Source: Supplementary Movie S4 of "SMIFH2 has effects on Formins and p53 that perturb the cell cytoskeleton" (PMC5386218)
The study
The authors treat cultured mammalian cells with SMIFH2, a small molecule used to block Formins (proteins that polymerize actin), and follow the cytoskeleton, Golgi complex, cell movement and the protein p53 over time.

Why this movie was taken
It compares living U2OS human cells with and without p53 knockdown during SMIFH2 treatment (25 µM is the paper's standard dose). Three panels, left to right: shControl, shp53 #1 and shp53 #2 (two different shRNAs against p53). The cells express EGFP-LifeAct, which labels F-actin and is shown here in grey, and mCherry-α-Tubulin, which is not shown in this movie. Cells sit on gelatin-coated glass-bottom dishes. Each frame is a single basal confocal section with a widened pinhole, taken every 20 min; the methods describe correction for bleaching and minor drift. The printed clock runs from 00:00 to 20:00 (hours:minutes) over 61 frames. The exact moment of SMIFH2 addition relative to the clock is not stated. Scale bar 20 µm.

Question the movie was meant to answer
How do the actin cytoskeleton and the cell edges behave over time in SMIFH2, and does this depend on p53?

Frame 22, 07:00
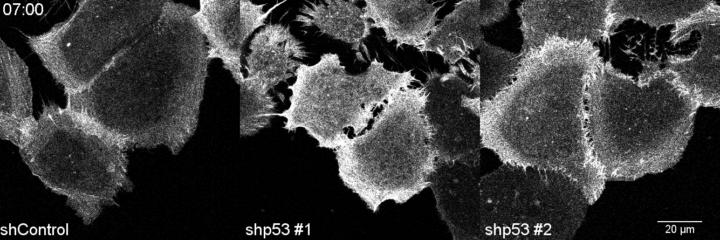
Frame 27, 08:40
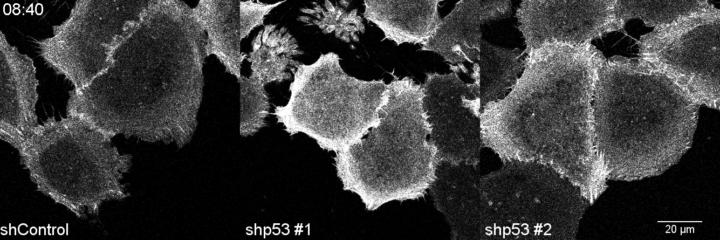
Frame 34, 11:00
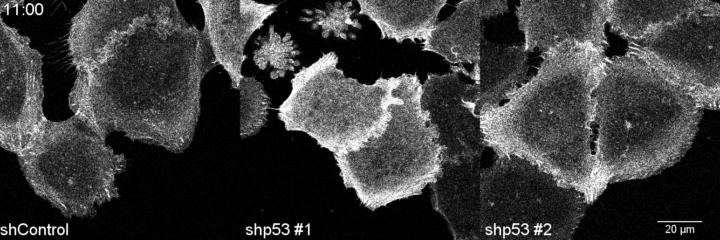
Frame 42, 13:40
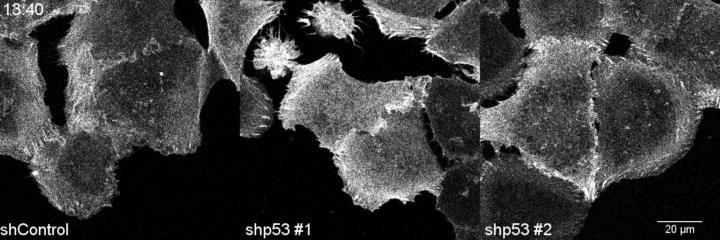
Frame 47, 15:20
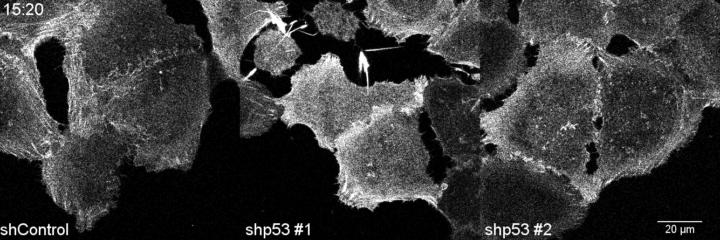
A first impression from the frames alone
Two separated cells pass through the same sequence: petals, stable bulbs, fine spikes, then a smooth disc. Both cells shrink to small footprints by about 07:00, split into radial petals by about 08:00, carry rounded bulbs by about 09:40-11:20, change to fine spikes at about 12:20-13:40, and end as smooth round footprints. The upper cell becomes smooth by about 14:00-14:40 and the left one by about 15:20. Close up, many bulbs look bright-rimmed with a dimmer inside, as membrane lobes with a cortical actin shell would. Ordinary blebs last around a minute, whereas these forms last for hours. The shared order suggests a stereotyped programme, perhaps arrested blebs or adhesion-pinned lobes that convert to spikes as linear actin assembly returns. This is inference: SMIFH2 toxicity or LifeAct overexpression could produce the same forms, and only two cells show them.

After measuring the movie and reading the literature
Two drug-treated cells bead, spike, then freeze
Two neighbouring cells treated with the actin drug SMIFH2 rounded up, carried finger- and bulb-shaped lobes that kept roughly the same positions for one to two hours, grew thin spikes, and became smooth discs whose internal pattern then barely changed, which may reflect drug injury although no death marker was imaged.

The tests that would decide the cause, namely a death marker, fast imaging, vehicle controls and washout, do not exist in these data. What follows is about two cells, side by side in one p53-knockdown field.

Both cells (2 of 2) pass through the order the first reader described. They retract on fibres at 06:20-07:00, split into petals, carry round-ended bulbs, grow spikes at about 12:00-13:40 and become smooth discs. The tubulin movie S5 shows the same shapes in the same cells, registered to a tenth of a pixel. Footprints shrink from 464 to 248 and from 412 to 228 square micrometres, then settle near 390 and 350.

Two parts of the first account weaken. Lobe positions are remembered at about 0.6 after 20 minutes, 0.45 after one hour and 0.2-0.36 after two, but little after four. 'Stable for hours' is too strong, and 20-minute sampling cannot separate a static lobe from fast blebs returning to one anchored place. The supposed actin shell is not supported either: my first rim measurement was biased, and the corrected profiles are nearly flat.

The end state adds something. LifeAct drops within one or two frames without matching tubulin loss. The discs are then nearly frozen, with tubulin texture correlating at 0.70 across two hours in both. The same cells gave 0.06 and 0.23 before rounding, and 93 windows elsewhere have a median of 0.09. Two of those windows exceed 0.7; by position they are explained by the neighbouring disc and the panel border.

I favour drug injury with rounding, but only at about 0.55. Against it, tubulin is retained, LifeAct partly returns and the left footprint grows later. A slow reversible programme remains possible, since neighbours recover microtubules. Mitosis is disfavoured: no spindle was seen and SMIFH2 nearly abolishes mitotic entry. A role for p53 cannot be judged. No independent repeat was found in four other movies.

The source passages, six figures opened and supplement text do not describe the sequence; several figures remain unopened. The nearest opened paper reports large, presumably apoptotic blebs six hours after 30 micromolar SMIFH2. SMIFH2 also inhibits myosin 2, which could slow bleb retraction, but that was not tested here. What is left as new is descriptive: the order, the one-to-two-hour position memory and the frozen end, in two cells.

Fast z-stacks with a membrane dye and a viability reporter would decide it. Lobe turnover within a minute would reject arrested blebs; a death marker before the disc stage would support injury.

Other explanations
1. Reversible programme (lobes convert to spikes as actin assembly returns, then re-spreading), about 0.25. FOR: neighbours regain microtubule arrays by 17-20 h; the source infers intracellular drug inactivation; footprints regrow 40-60% and LifeAct partly returns. AGAINST: near-frozen discs. Formin activity is unmeasured.

2. Mitotic rounding with slippage, about 0.1. FOR: about 7 h rounded, central tubulin brightening. AGAINST: no spindle, furrow or daughters in the basal section; mitotic entry 0.17% versus 4.67% in DMSO. A spindle above the section could be missed.

3. Imaging artefact as the whole explanation, below 0.05. AGAINST: two registered channels agree. Focus can still shape lobes in a single basal section.

4. LifeAct overexpression or phototoxicity, about 0.05 alone. Untestable without vehicle; brightly labelled neighbours do not do it.

5. p53 loss: not testable. 2 cells in one shp53 #1 field; 0 seen in shp53 #2 or shControl.

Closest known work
- PMC10218792 (opened, passages), nearest: large, presumably apoptotic blebs 6 h after 30 uM SMIFH2 in NIH3T3; shrinkage and cytotoxicity above 25 uM. Same: drug, timing, bleb-like rounded cells. Left as new: the stage order in 2 U2OS cells, 1-2 h position memory, and the near-frozen disc.
- PMC4807848 (opened, passages): rounded cells store surplus surface in bleb-like protrusions. Differs: trypsin-rounded cells, mean radius 0.25 um, no spike or disc stage in the passages read.
- PMC8121067 (opened, passages): SMIFH2 also inhibits non-muscle myosin 2, lowers traction within 10 min, and its block of myosin was not reversed by washout in vitro. Differs: the passages read do not describe lobes. Mechanistic lead only.
- PMC5386218: the source.
Searches on stable blebs, bleb-to-filopodia change and pearling gave no closer match by title and opening.

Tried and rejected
Combined-channel segmentation merged cells (discarded). Whole-circle persistence included neighbours and was repeated in free sectors. The actin-rim measure of a check was withdrawn after bias controls. The five-region texture control was widened to 93 windows, of which 2 exceed 0.7. A phase-bright S2 cell could not be resolved into lobes. An S1 control round cell with branched fibres showed no petals but is cut by the frame. A retracting shp53 #2 cell left branched actin tracks and re-spread without bulbs; a late spiky patch there is too brief to stage.

